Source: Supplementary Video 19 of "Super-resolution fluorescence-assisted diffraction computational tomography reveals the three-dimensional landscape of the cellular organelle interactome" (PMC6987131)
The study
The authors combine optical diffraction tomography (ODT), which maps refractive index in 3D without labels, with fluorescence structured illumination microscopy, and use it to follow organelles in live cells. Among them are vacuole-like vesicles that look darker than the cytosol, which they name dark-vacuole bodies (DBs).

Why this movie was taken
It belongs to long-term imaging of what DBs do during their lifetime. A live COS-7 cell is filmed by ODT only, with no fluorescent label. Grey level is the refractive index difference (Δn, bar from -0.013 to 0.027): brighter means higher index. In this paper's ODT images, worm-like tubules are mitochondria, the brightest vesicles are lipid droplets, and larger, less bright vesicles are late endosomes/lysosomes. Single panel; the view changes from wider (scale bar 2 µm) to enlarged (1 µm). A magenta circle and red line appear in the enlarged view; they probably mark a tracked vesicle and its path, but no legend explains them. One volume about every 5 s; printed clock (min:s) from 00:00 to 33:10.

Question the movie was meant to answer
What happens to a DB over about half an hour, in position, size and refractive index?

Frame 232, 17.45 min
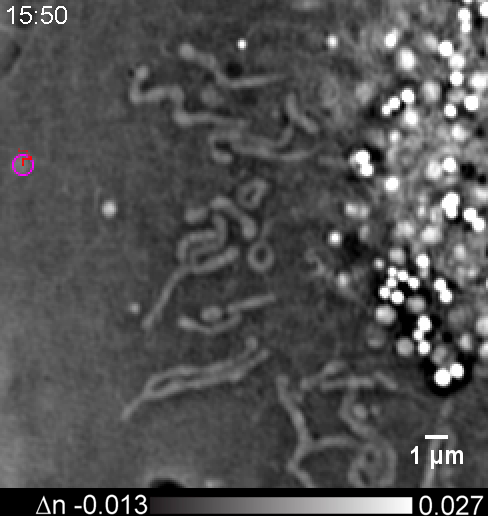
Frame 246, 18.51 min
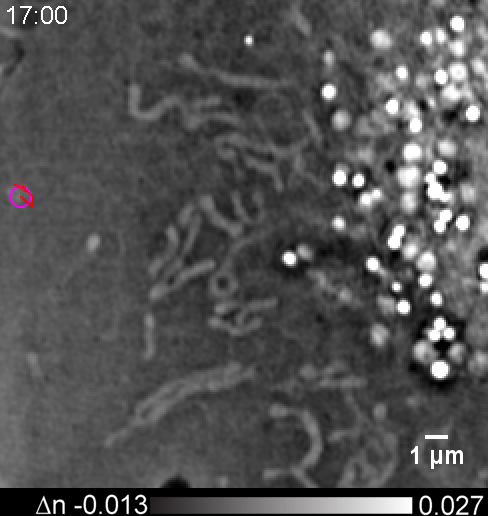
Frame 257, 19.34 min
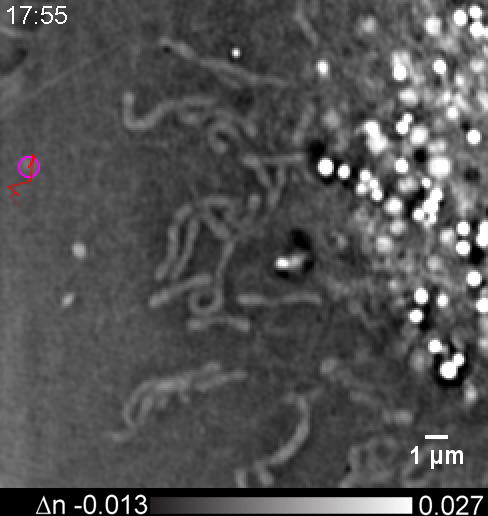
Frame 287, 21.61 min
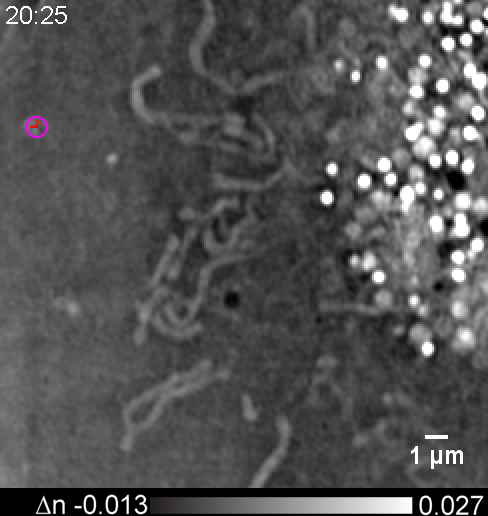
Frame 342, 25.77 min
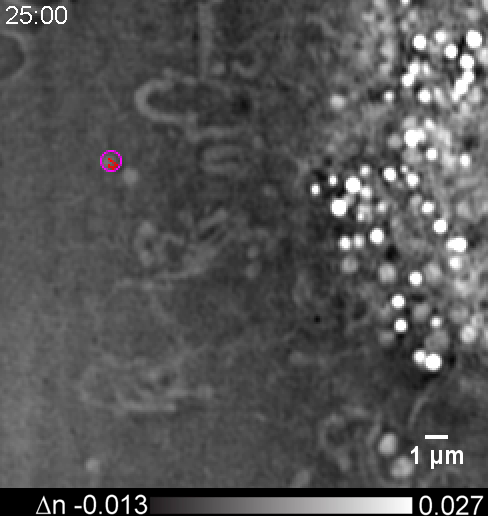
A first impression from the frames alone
A second DB also pales and appears to get smaller after travelling outward. Frames: a sharp dark DB near the coil at 19:30 looks smaller and paler by 20:25-20:35, is a faint small spot around 21:40, and is lost by about 22:50. Notes: it ran about 4 µm outward while still dark, then lost about half its contrast, with a partial recovery at 21:55. Large cluster DBs remain dark. Inference: two peripheral DBs paling after outward runs hint that loss of darkness depends on position or on time since leaving the cluster. This case does not depend on the uncertain identity of the tracked DB.

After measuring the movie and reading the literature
A second dark vesicle fades near cell edge
One more low-density dark vesicle left the crowded cell centre and lost nearly half its darkness over about four minutes; its flicker follows image-wide contrast changes, a change in depth cannot be excluded, and the source paper already describes such fading as the usual end of these vesicles.

The test that would decide this case, following the vesicle through neighbouring planes, cannot be run: only one plane is published. What follows concerns one vesicle.

A dark-vacuole body appears black left of the droplet cluster at 19:00, moves about 3 µm by 20:00 and pales beside coiled mitochondria. Its depth below local background falls from at least 68 grey levels (clipped) to about 50 by 21:00 and 38 by 23:00. It is not gone at 22:50; a pale spot lasts to about 23:10.

The shrinkage is weak. While the core is clipped, width is overestimated; simulation shows an effect of several pixels. In unclipped frames width falls only from 0.63 to about 0.57 µm.

The paling has two parts. The flicker is shared with the image: frame-to-frame changes follow mitochondrial contrast in 3 of 3 separate boxes. The slow decline is not: relative to that contrast the vesicle still falls by about a third or more in 3 of 3 boxes, and a bright peripheral vesicle keeps its level. During the early drop, however, the original far box and 1 of 3 smaller boxes gave a flat ratio, darkness returned for one frame at 21:45, and the probable same object was pale before it was black. So the vesicle may simply have moved in depth. I put a real change at 60% and depth movement at 30%. Its cause, whether filling, flattening or fusion, is untested.

Two of three other movies show paling: the tracked vesicle and a small companion in Video 20, and one in Video 27. In Video 20 field contrast did not fall. Against a rule of position, a larger outward vesicle there stayed nearly black for about six minutes, and one just outside the cluster in the main movie stayed dark. Video 17's edge-formed vacuole stayed dark, then was gone.

The source paper already reports the fate: 23 of 26 vesicles collapsed into the plasma membrane, with one fading example plotted in Fig. 5e, and three became late endosomes or lysosomes. It does not single out this vesicle or compare position with time since departure. Macropinosomes are known to shrink by ion and water efflux, in other cells and with dye. Searches of titles and abstracts found no position study. This is one more example of a reported fate, with depth uncontrolled, and the position idea remains a guess.

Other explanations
1. The DB itself moves out of the displayed plane with no change in content: about 30%. For: brightened into view at 18:40-19:00, jumps and recoveries, coil beside it blurs at 20:50-21:40. Against: gradual course similar to Fig. 5e; not decisive.
2. Whole-field contrast loss alone: about 5%. It accounts for flicker and part of the 20:10-21:20 drop, but not the later decline in 3 of 3 boxes; the upper-left box did not lose contrast at all (15.2 to 15.4).
3. Motion blur: under 3% as whole cause; speed versus depth rho -0.36, p=0.03, so a minor contribution is likely.
4. Conversion to late endosome/lysosome (3 of 26 in the paper): a few per cent; no bright vesicle is seen in its place to 24:00.
5. Position controls paling (first reader): not separable from age, z or thickness. Two DBs count against a sharp rule: one just outside the cluster stays dark by eye at 27:00-31:30, and the larger outward DB of Video 20 has core only 0 to 5 for about 6 min.

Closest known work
Nearest: PMC6987131 (source, opened). Same: outward DB fading and vanishing, Fig. 5e and Video 20. Different: another vesicle, over about four minutes. Left as new: only one extra, uncontrolled-in-z example and the contrast check. PMC9203271 (opened, passages): macrophage macropinosomes shrink to about 20% of initial volume from 5 to 15 min by ion and water efflux; dye-filled, other cells. PMC9630563 and PMC10669708 (search openings only): macropinosome ion-channel review; tomography of large, persistent vacuoles. Searches found no study of DB paling against position; the search covers titles and abstracts only.

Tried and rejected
First automatic track and Gaussian fit rejected: unstable widths, lost the DB at 22:10. Clipped FWHM rejected as evidence of shrinkage after simulation. My earlier reading that far-field contrast explains the main early drop was narrowed after splitting the field: 1 of 3 boxes showed no contrast loss. A check returned nothing and was redone; the track of Video 20's larger DB switches object after frame 197 and was dropped from there. The measurement does detect a visible case (Video 20's tracked DB). z could not be tested.

